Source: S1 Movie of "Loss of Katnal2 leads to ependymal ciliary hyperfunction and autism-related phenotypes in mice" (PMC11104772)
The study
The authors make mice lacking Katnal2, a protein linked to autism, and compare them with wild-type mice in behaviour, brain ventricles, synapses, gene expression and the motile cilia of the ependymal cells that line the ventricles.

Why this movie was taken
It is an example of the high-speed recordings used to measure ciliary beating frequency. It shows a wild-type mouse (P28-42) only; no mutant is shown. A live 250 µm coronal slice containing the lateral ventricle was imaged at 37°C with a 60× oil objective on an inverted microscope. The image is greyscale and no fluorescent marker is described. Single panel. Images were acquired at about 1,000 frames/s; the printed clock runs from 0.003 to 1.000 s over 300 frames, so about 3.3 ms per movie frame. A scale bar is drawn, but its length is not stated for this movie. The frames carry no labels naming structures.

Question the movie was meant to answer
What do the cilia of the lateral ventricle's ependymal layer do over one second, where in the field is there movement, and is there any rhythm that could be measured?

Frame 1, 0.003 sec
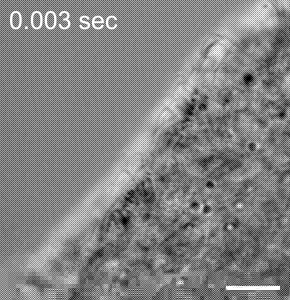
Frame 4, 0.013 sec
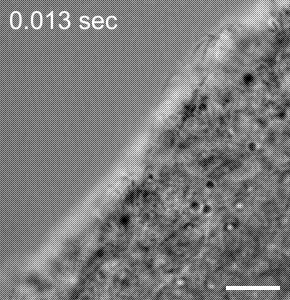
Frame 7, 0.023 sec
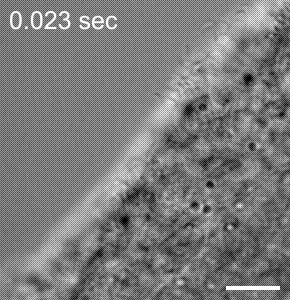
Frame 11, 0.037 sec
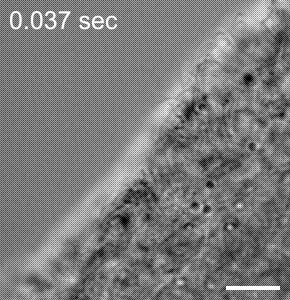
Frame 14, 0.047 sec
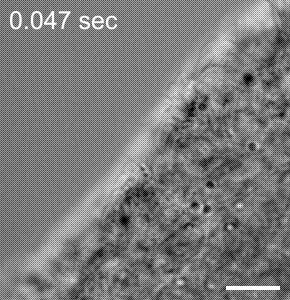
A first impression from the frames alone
One small ciliary cluster holds two beat rates, so the frequency boundary may fall within a cell. Seen: the earlier notes and summary give about 20.5 Hz for one half and 26.5 Hz for the other, while the whole cluster is shorter than one scale bar. Known: cilia of one multiciliated cell are usually close enough to couple hydrodynamically and tend to share a rate. Inference: either a cell border crosses the cluster and two tightly packed neighbours ignore each other's flow, or one cell's tuft splits into two frequency domains. The second would be unusual, because rates would then be set below the level of the cell. The scale-bar length is not stated and no borders are marked, so the movie cannot choose. Overlap of cilia at different depths is a third possibility.

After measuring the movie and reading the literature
Neighbouring cilia bundles keep different beat rates
In one second of one normal mouse brain slice, two touching bundles of cilia beat at about 26.6 and 20.5 times per second without locking, and they are more likely tufts of different cells than two rates inside one cell, although the movie cannot prove it.

What cannot be tested comes first: this movie shows no cell borders, basal bodies or depth, and the paper has no other movie. Whether the frequency step lies within a cell or between cells is therefore undecided. Everything below concerns one boundary in one cluster in one second.

The observation holds. In the left patch 22 of 28 small tiles beat at 25-28.5 Hz; in the lower right patch 12 of 12 beat at 18.5-22 Hz. The gap is there in all three thirds of the movie, with a second harmonic for each rate. The two patches do not lock: in a common band they slip 5.4 cycles in 0.9 s, locking 0.10, while two parts of the left patch stay locked at 0.96. The step takes about 12 pixels, about 2 um if the bar is 10 um as in Fig 3I (inference).

The description needs one correction: there are more than two rates. A strip above is near 22.7 Hz (6 of 6 tiles) and a weaker patch is near 16-17 Hz (14 of 16).

I favour tufts of different cells (about 70%, inferred). Frames averaged by beat phase show two separate bundles with almost no shared area, and the paper's own SEM shows separate tufts abutting at their tips. Several results pull the other way. The offset across the wall is 4.1-4.5 um against 2.3-3.1 um along it, less lopsided than I first measured; the step to the upper strip runs along the wall; and the upper strip and the 16 Hz patch overlap. The two patch centres are close enough to fit in one tuft. One half of the lower right patch gave a different mean rate by phase (23.65 Hz) than by spectrum (20.4 Hz). A split tuft keeps about one chance in ten.

The suggestion that the neighbours ignore each other's flow is not supported. Locking is absent, but my test for weaker coupling failed its own simulation.

The rates are ordinary: the paper's wild-type ROIs span about 10-37 Hz, pooled from ROIs at least 30 px apart with no map of neighbours in what I read. The nearest known work is in zebrafish, where beat rate forms patches and a labelled cell matches its patch; a mouse lateral-ventricle preprint also reports varying rate across the field. What is left is one measured mouse example. A face-on frequency map with labelled junctions, over several seconds, would decide the question.

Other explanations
A. One cell's tuft split into two frequency domains: about 12%. For: patches touch; their centres are only about 5 um apart, within one tuft as seen in Fig 6C. Against: disjoint bundles and four rates. Not excluded.
B. Slice damage or local contact leaving one tuft partly uncoupled: about 7%. For: cut 250 um slice; the 16 Hz patch is the least regular, phase scatter 0.17 cycle. Against: left and lower right are both regular, 0.05 cycle.
C. Overlap in depth as the whole account (both rates everywhere): about 8%. For: both peaks in border blocks, 6 of 28 left tiles peak elsewhere. Against: 12 of 12 lower right tiles are near 20 Hz and none of them at 25-28.5 Hz. Different cells at different depths is part of the best explanation, not of this rival.
D. Artefact (compression, aliasing, short record): about 3%. Against: 3 of 3 thirds, harmonics at twice each rate, 6 Hz gap against about 1 Hz resolution.
Coupling: full locking is ruled out for this pair in this second. Weak coupling is NOT tested. In simulated oscillators the wobble test fired in 12 of 60 runs with no coupling and only 32 of 60 at 2 Hz coupling, so it is neither specific nor sensitive; its negative result here says nothing. 'Neighbours ignore each other's flow' is therefore unsupported.

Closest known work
Nearest: PMC9940908 (opened in passages), zebrafish nose and adult brain tela choroidea. Same: patches of different rate, local synchrony only; a single cell's rate matched its patch. Differs: zebrafish, cells of 4-5 um, labelled cells. Left as new: one side-view example in mouse ependyma with 5.4 measured cycles of slip across a step of about 12 px.
PMC11870595 (opened in passages), preprint, mouse lateral ventricle: varying rate across the field in WT; loss of synchrony even within individual cells only in slowed areas of nNOS knock-outs. Makes the within-cell rival conceivable, but the passages read give no two-rate normal cell.
PMC7790191 (opened in passages), cultured ependyma: groups connected pixels of similar frequency as one cell, an assumption and not a test.
PMC5651853 (opened in passages): three rate classes of lateral-ventricle cilia.
PMC3555703 (opened in passages): large apertures may include cilia at different rates.
PMC9178357 (opened in passages): airway and ependymal rates 4-52 Hz.
PMC4113993 (abstract only): flagellar synchrony falls with distance.

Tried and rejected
Wobble test for weak coupling: discarded after simulation, 12 of 60 false alarms and 32 of 60 hits at 2 Hz coupling. First phase comparison used different bands per patch; repeated in one common band with the same answer for the main pair, but the 16 Hz patch is not trackable that way. Time-reversed surrogate for phase-locked area: over-strict for steady beats. 'Displacement mainly across the wall': weakened by re-measurement. Unaveraged per-pixel peak map: noisy, jumps to harmonics. NMF: component number arbitrary.

